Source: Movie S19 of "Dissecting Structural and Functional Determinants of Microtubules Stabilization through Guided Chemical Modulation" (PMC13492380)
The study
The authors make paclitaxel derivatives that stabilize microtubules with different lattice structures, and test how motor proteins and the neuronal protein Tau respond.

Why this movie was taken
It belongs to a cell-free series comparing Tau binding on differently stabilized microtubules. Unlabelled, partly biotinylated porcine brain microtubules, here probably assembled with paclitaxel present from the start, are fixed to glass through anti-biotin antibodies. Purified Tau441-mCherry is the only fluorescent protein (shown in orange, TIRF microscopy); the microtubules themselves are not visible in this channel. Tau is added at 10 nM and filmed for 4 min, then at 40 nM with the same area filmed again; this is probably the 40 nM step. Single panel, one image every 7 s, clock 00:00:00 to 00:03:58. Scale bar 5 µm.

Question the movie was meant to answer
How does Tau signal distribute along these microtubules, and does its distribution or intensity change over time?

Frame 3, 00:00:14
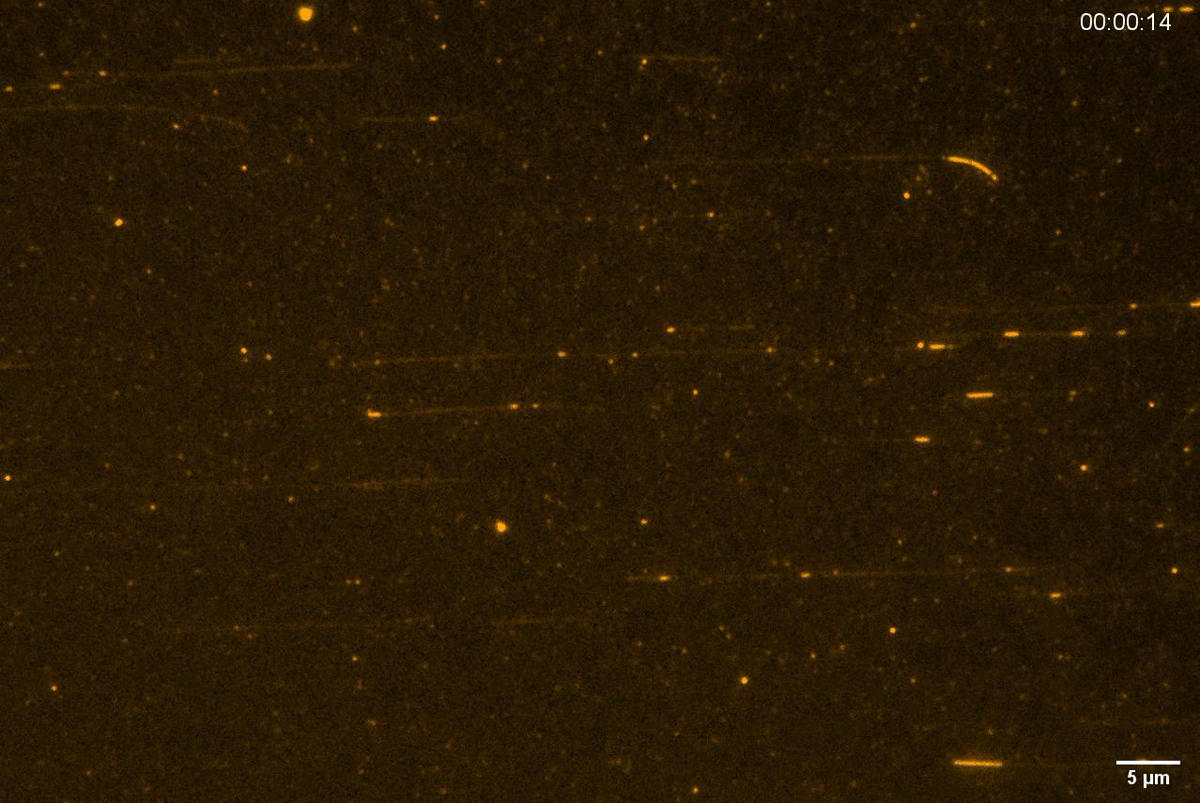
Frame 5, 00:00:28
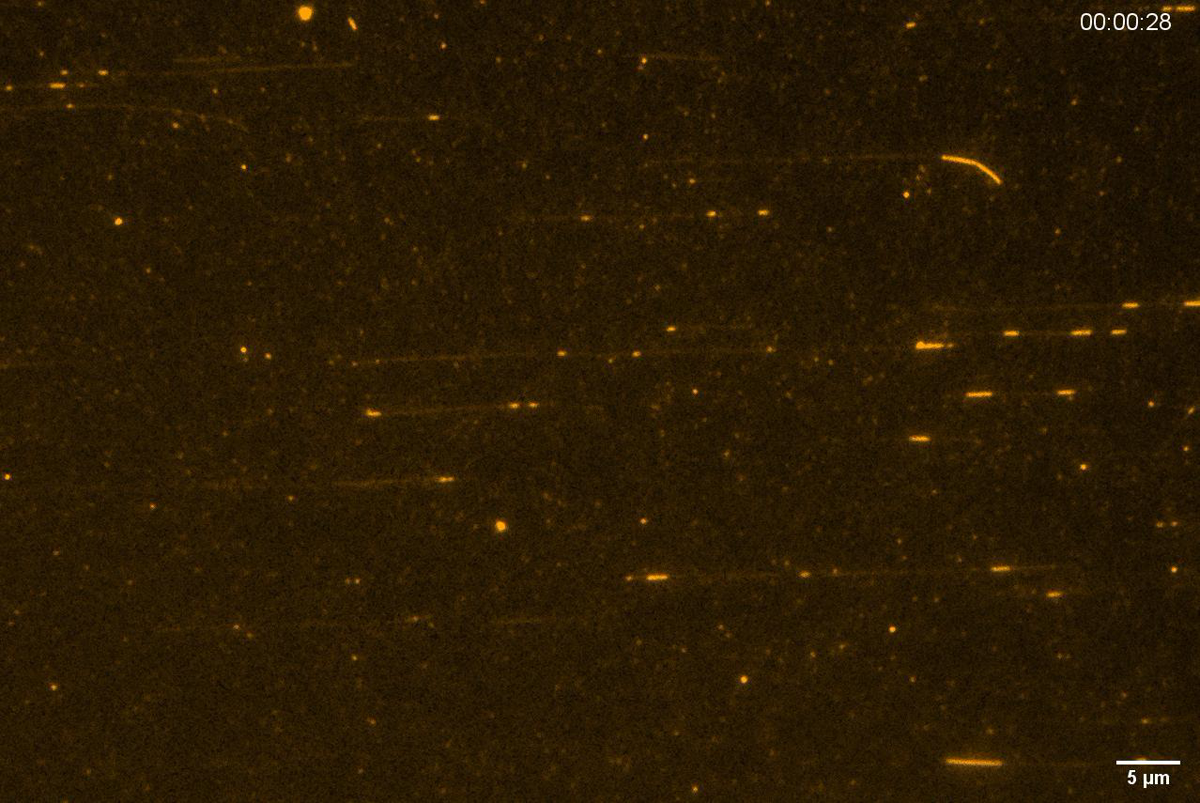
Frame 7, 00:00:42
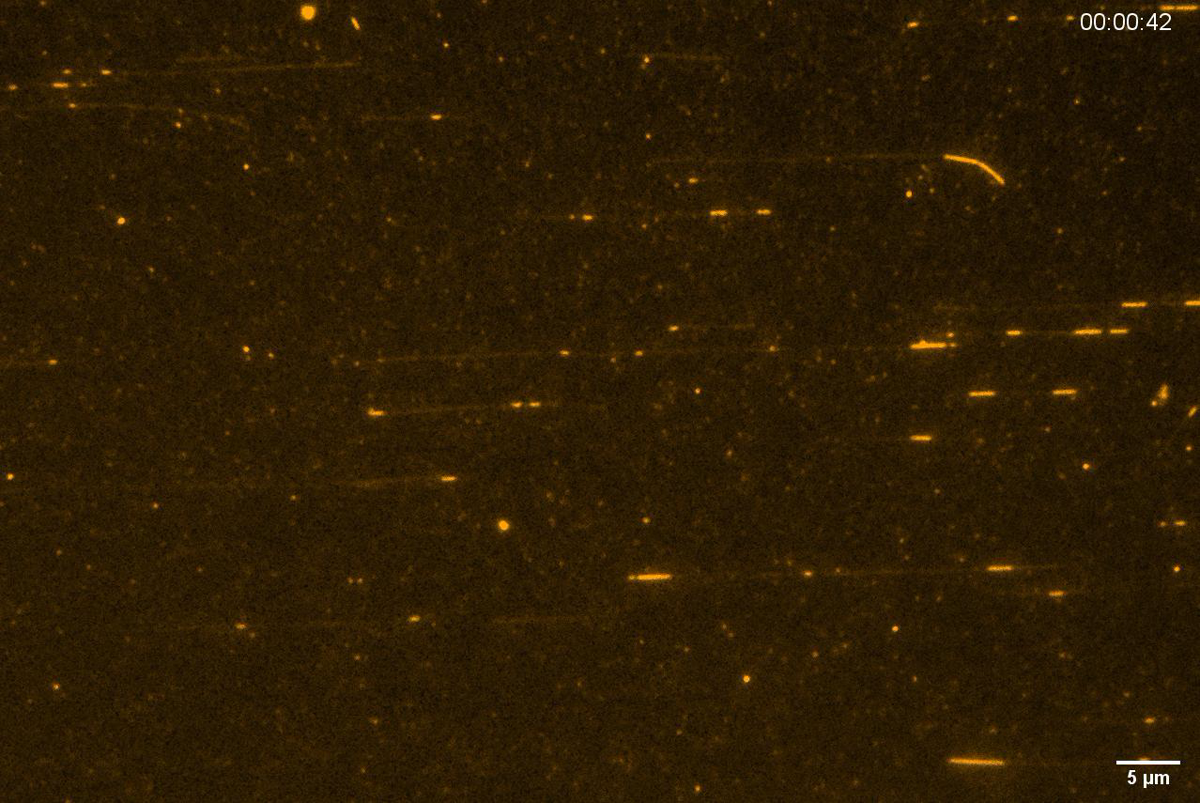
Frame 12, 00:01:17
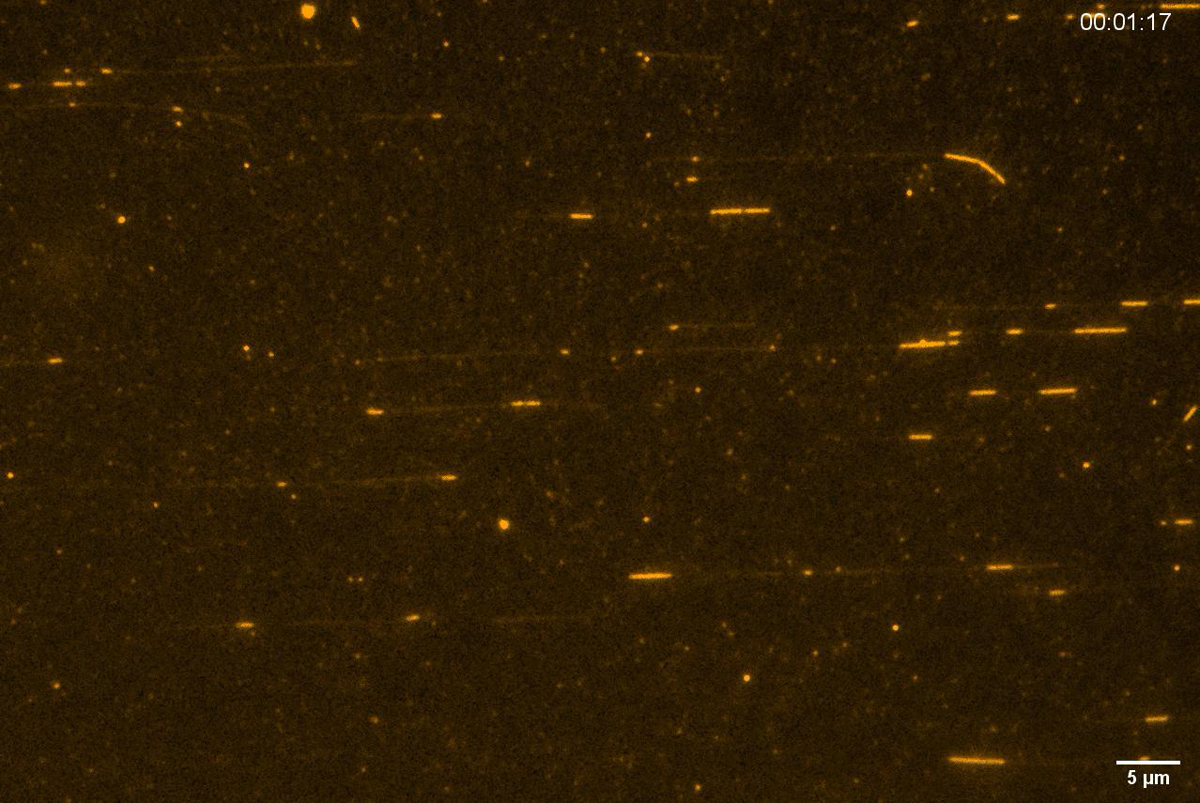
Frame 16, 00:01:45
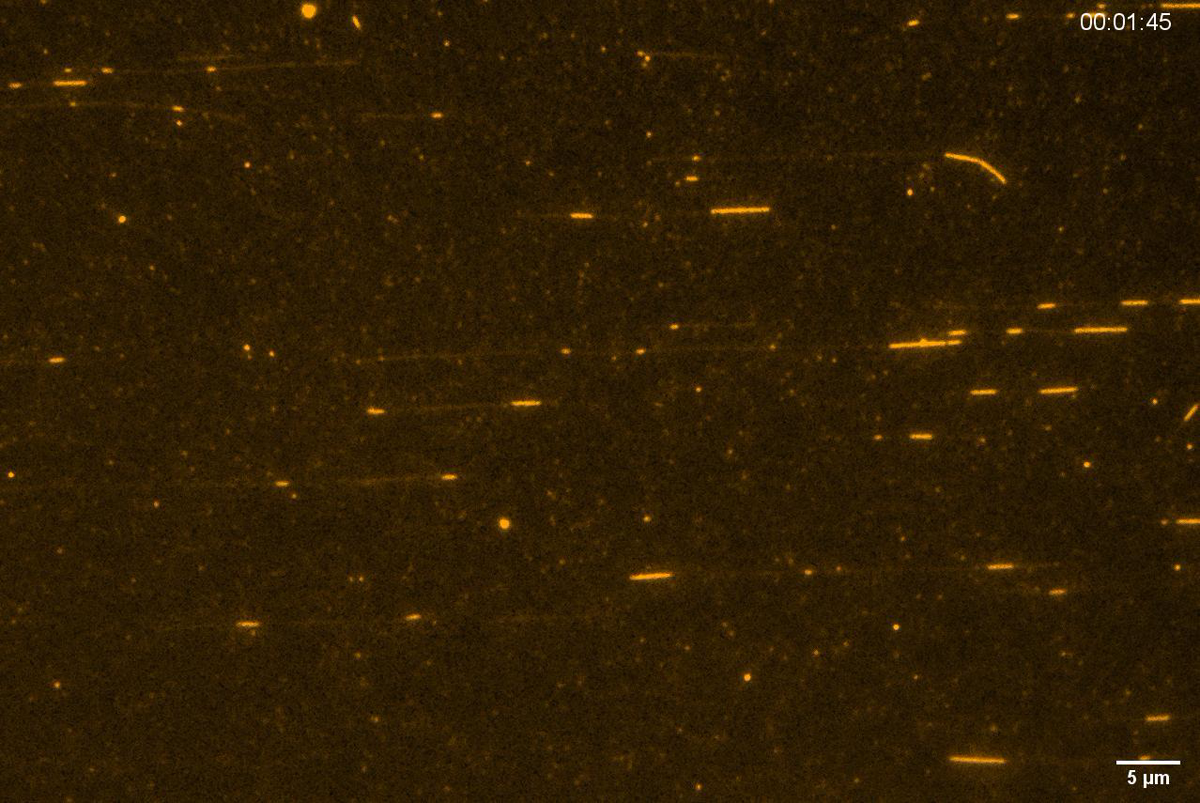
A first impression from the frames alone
Paired Tau foci mark the two ends of a stretch, then the domains grow inward while the outer ends hold. Seen: in several pairs, two foci appear first, their facing edges advance until they fuse, and the outer ends barely move afterwards. The notes count at least six such mergers and find no clear acceleration as the gap closes. Known: Tau envelopes grow cooperatively from their edges and favour compacted lattice. A single nucleus should be free to grow both ways, so repeated seeding at both borders is unexpected. Inference: the stretch may be structurally distinct, with borders (protofilament-number switches, defects or drug-occupancy boundaries) that both nucleate Tau and block outward growth. For pairs with no faint thread outside them, the borders could simply be the two ends of a short microtubule.

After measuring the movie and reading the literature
Tau patches start at borders, then fill inward
In five of seven merging pairs of Tau patches on paclitaxel-treated microtubules, the outer edges stayed put while the inner edges grew together; some of these borders look like the microtubule's own ends and others lie along its length, for reasons not tested here.

What could not be tested comes first. Microtubule ends were not imaged in this file, the low-dose movie of the same condition was not opened, and there is no washout. The cause of the borders is therefore open.

Tau forms dense cooperative envelopes on paclitaxel microtubules, and these grow and shrink only at their edges (PMC13128492). The first reader saw pairs of envelopes start at the two ends of a stretch and grow together while the outer edges held.

The pixels support this for most pairs. After drift correction, seven fusions were followed. In the clearest, foci 4.5 um apart appear at frames 3-4; facing edges advance 1.64 and 1.34 um and meet at frame 12, while outer edges move about 0.06 um. Both outer edges held to fusion in 6 of 7 pairs and to the end in 5 of 7. D347 grew outward throughout and G crept outward later. By edge, 13/14 were static to fusion and 12/14 to the end, against about half on unmerged envelopes (Fisher p=0.005 and 0.03).

Several measurements pull the other way. Time before fusion is short. Some borders pause for 70-100 s and then give way. One-way growth in unmerged envelopes is 15 of 22, which could be chance (p=0.067 by recount). Leaving out outer edges that look like microtubule ends gives 8/10 static, p about 0.065, so interior barriers alone are not established.

What are the borders? In the post-assembly paclitaxel movie, 3 of 10 filaments (P2, P3, P5) carry envelopes at both ends that close inward, though those envelopes predate the movie, and the threshold edge on P3 falls back as that end dims. A held edge at a microtubule end is expected; starting there is the informative part. In the main movie, four pairs lack thread beyond one border, as at an end. Clear thread continues past four other borders, on C left, C right, D333 and E, so these lie within the lattice unless filaments overlap. Opposed growth within pairs argues against polarity.

My reading is that envelopes start at ends and at some interior sites and grow inward (65%). Protofilament switches, annealing joints, drug boundaries and glass anchors are all untested. Drug-induced defects are known (PMC8713758), but nothing here links them to Tau.

The source paper reports expansion, coverage and rate, not start sites or held edges, in the passages read; its figures could not be viewed. The founding envelope papers were not reachable, so earlier description is quite possible. The next test is to use the authors' interference-reflection channel to place ends, then re-add Tau after washout.

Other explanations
1. Both borders are the two ends of a short microtubule. For: 3 of 10 PTXpost filaments are this; four main-movie pairs lack thread beyond one border. Against: clear thread beyond four main-movie borders, unless filaments overlap or abut. About 35% as sole cause in the main movie.

2. Random seeding plus selection of pairs whose inner edges advance, with pausing common. For: about half of unmerged edges are static; one-way growth is not significant (15/22, p=0.067); interior-type outer edges alone give 8/10, p about 0.065. Against: 12/14 outer edges static to the end (p=0.03 as run); 5 of 7 pairs holding both (p=0.013 if edges are independent at 0.5). About 25%. A full seeding simulation was not run.

3. Microtubule polarity. Against: opposed growth within pairs on one line (C right, D333; P2, P3). Under 5%, barring antiparallel overlap.

4. Glass anchor points that resist compaction. Not tested; about 15% for interior borders.

5. Drift, saturation or display artefact. Against: residual drift 0.1-0.35 px versus edge moves of about 10-25 px in the main pairs; under 0.1% of pixels saturated after frame 1. Under 3%. Fluorescence dimming can fake an edge retreat, as on P3.

Rivals 1, 2 and 4 overlap, so these do not sum to one.

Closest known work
Nearest opened: PMC13128492 (Siahaan et al. 2026; keyword passages). It states that envelopes grow and shrink only at their boundaries. Same: edge-only growth. Left as new, if not in the unread founding papers: held outer edges in 5 of 7 merging pairs and start sites at borders.

PMC13492380 (source, opened): same movies, envelope expansion; no edge-by-edge analysis in the passages read.
PMC13714281 (keyword passages): envelopes on taxol microtubules and compaction; no start position in the passages read.
PMC13619133 (keyword passages): sharp envelope and gap boundaries; no end seeding in the passages read.
PMC8713758 (keyword passages): drugs can induce protofilament-number switches and defects; no Tau link in the passages returned.
PMC9589210 (abstract opening only): Tau patches; not opened.

Siahaan 2019 and 2022 and Tan 2019 were not found by search, and two ids guessed for them failed. They are the likeliest place for earlier kymographs of merging or end seeding.

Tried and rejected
Opening the 10 nM movie of the same field failed through file order: si_021, opened as S18, did not register with the main field (ncc 0.06) and is probably S25; two other choices turned out to be cell movies. Compaction as visible shortening: D333 and C right shrink by about 0.1-0.2 um after fusion, too near drift and threshold error to claim. General one-way growth as a rule: not significant (15/22 by recount). Polarity: rejected by opposed growth within pairs. Lattice-defect cause: untestable in one Tau channel.

